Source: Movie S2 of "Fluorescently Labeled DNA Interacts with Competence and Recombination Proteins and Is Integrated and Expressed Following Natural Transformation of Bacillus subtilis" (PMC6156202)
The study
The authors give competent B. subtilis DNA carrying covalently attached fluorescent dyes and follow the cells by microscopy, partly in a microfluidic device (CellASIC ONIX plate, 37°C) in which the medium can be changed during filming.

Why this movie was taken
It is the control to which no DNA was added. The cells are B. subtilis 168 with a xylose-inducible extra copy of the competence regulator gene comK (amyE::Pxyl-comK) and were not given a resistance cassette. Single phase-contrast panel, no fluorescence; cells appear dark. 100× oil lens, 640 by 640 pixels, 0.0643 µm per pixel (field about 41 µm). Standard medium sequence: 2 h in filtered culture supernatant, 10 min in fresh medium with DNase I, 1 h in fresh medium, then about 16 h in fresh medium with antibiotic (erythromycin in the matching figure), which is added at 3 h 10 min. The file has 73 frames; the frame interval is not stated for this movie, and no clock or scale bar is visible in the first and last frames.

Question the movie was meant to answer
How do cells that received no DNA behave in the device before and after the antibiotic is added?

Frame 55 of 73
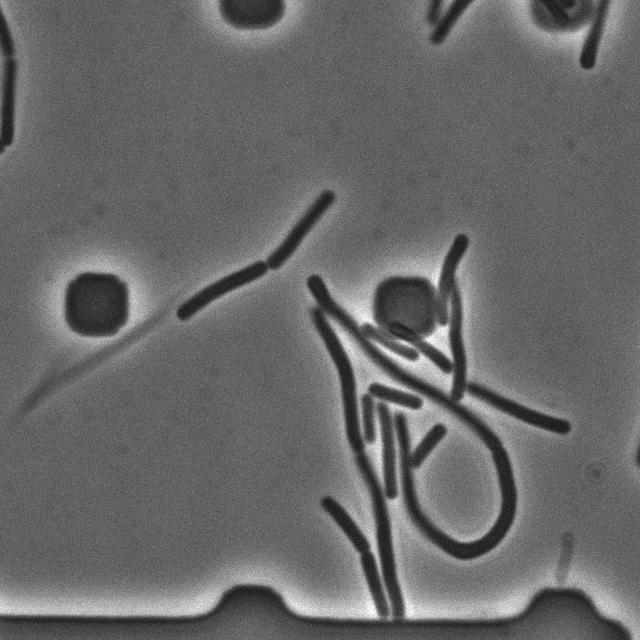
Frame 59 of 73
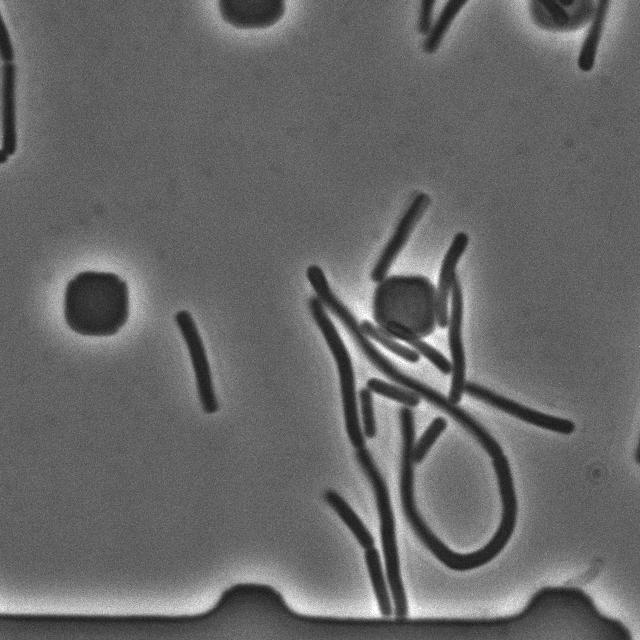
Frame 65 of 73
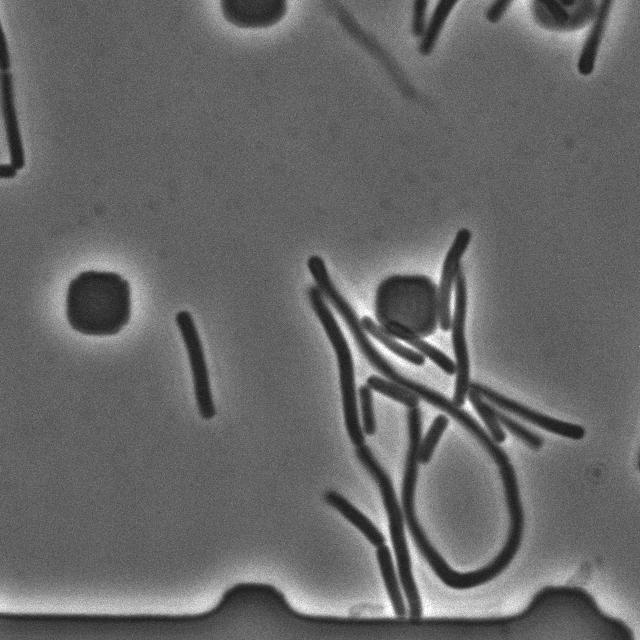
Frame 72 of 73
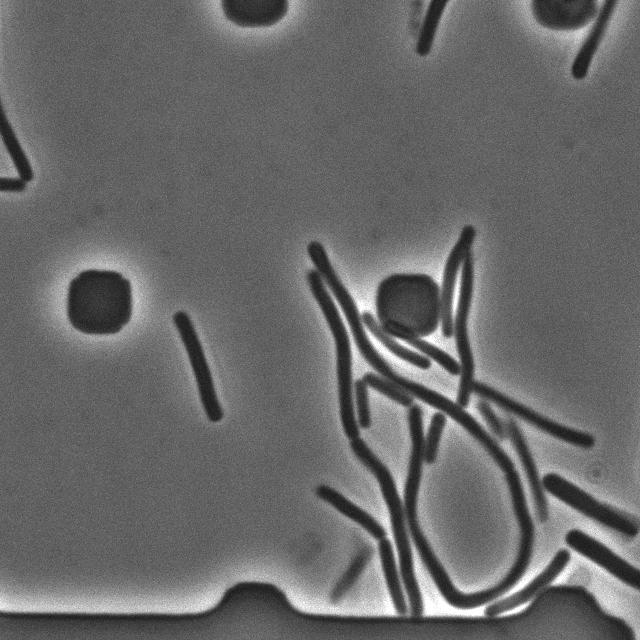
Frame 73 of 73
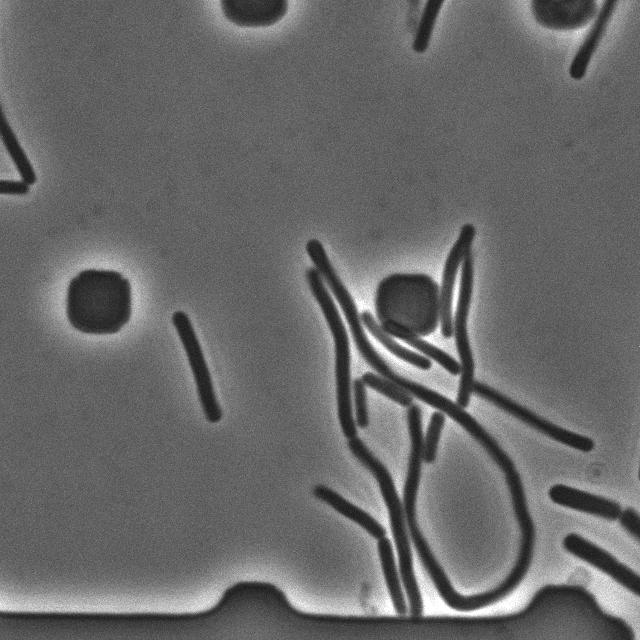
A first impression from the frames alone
Thick, fast-growing, promptly separating rods arrive late in a no-DNA control. Seen: a joined pair of dark rods is absent at frame 67 and lodged by frame 68. Its upper cell lengthens about 16% per frame (doubling near 1 h if frames are 15 min apart) and shows a clear gap by frame 73. Neighbouring residents in the same liquid lengthen about 1% per frame, and these rods also outpace the residents' initial 9%. They look wider (about 1.1 versus 0.7–0.9 µm). Inference: general nutrient exhaustion becomes an unlikely cause of the residents' slow state. The newcomers could be a contaminant, carry-over of a resistant strain from another well, a spontaneous resistant mutant, or cells that never entered the forced competence state. This matters because fast growth under drug is probably how transformants would be scored.

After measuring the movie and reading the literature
Fast-growing cells drift into a no-DNA control
Near the end of the control film one pair of thicker bacteria drifts in and grows at a rate that would double it in about an hour, close to the rate the paper reports for cells dividing under the drug, while eight measured neighbours barely lengthen; why is untested.

First, what cannot be tested: there is no second no-DNA movie, no genotype and no check of the drug in the chamber. This is one event, two rods.

The control film is meant to show that cells given no DNA stop growing once erythromycin arrives. Late in the film most do: 8 of 8 residents measured lengthen by 1.3% or less per frame, three of them not at all, in keeping with the paper's 0.046.

At frame 68 a joined pair of dark rods appears beside the looped filament, where nothing lay at frame 67. The observation holds. The pair grows from 6.6 to 11.3 µm in three frames, doubling in 3.9 frames, or 59 min if frames are 15 min apart as in the sister movies. It does not slow, and the upper rod shows a gap by frame 73. That is about 14 times faster than the quickest resident. The rods are wider, but only by some 10-25% against a resident in equal focus. Being washed in does not explain the speed: 2 of 2 earlier lodged pairs grew about 1% per frame.

What does it mean? Both kinds share the liquid, so lack of nutrients is an unlikely cause of the residents' state. I favour, at about 60%, a drug-insensitive lineage grown elsewhere in the device. Its doubling is close to the 61 min reported for cells dividing under drug, and stout rods also arrive and multiply in Movie S3, where DNA was given. Whether it is carry-over, a contaminant or a mutant cannot be told; L22 mutants are known (PMC11567004).

Several results weaken this. The number of passing cells does not rise beforehand. Late arrivals in S1 show no obvious fast growth. A free chain of residents was slowing near or before the nominal drug switch, so forced ComK, which by itself blocks division (PMC12403567), may hold them, with the drug weak by then. Or the pair had only just met the drug; 45 min without slowing argues against this but is short.

The paper does not report the event in the passages read. It says cells without DNA do not grow, and Fig 5B shows another field. One pair, about 16.75 h in, does not undo the transformation result, which rests also on GFP and colonies. It shows only that, in this one movie, growth under drug was seen without added DNA, so drifting cells need their history checked. It is a caution of a familiar kind.

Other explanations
1. Drug-sensitive cells from a drug-free pocket that had only just met the drug, about 17%. For: loose cells pass throughout. Against: growth does not slow in 45 min, while erythromycin acts within minutes (established knowledge); local delivery was not measured.
2. Drug weak or absent late on, residents held by forced ComK, about 20%. For: ComK alone blocks division and replication (PMC12403567); a free chain slowed from 6 to 1% per frame in frames 9-13, near or before the nominal switch. Against: the isolated resident's rate is flat over frames 56-73, though ComK-arrested cells might not recover anyway.
3. Imaging artefact, under 3%: frame differences normal, edge sharpness alike, neighbours continuous.
4. Being washed in is enough to grow fast: not supported; 2 of 2 earlier lodged pairs grew about 1% per frame.
General nutrient exhaustion of the shared medium is unlikely as the cause of the residents' slow state; this part of the first reading is supported, from one pair.

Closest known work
Nearest: PMC6156202 (source, opened): same movie; cells dividing under drug after DNA double in 61 min. Differs: it reports no growth without DNA. What is left as new is one unreported pair in its control.
PMC11567004 (opened): spontaneous L22 resistance to erythromycin in B. subtilis; gives a mechanism, not this case.
PMC4896167 (opened): B. subtilis restarting growth after 1 h of erythromycin in a flow chamber (7% of non-competent cells); regrowth is after drug removal, not in drug.
PMC12403567 (opened): forced ComK inhibits division and replication and mutants regain growth; a second reason why residents may be stalled.
Searches for device carry-over and emerging resistant cells gave titles only, no match.

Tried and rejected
Loop-interior area as growth measure: failed, threshold merged it with background in many frames; replaced by hand tracing. Passing cells as sign of an upstream colony: no rise towards frame 68, which counts against it. Width explained by defocus: rejected. Some half-depth widths failed where profiles met neighbours. S3 growth rates not measured because its interval is unknown. Movie S4 viewed: 20 min with no late phase, so it cannot test the finding. The earlier '27 times' comparison was for one resident; corrected to 14 times against the quickest of 8.

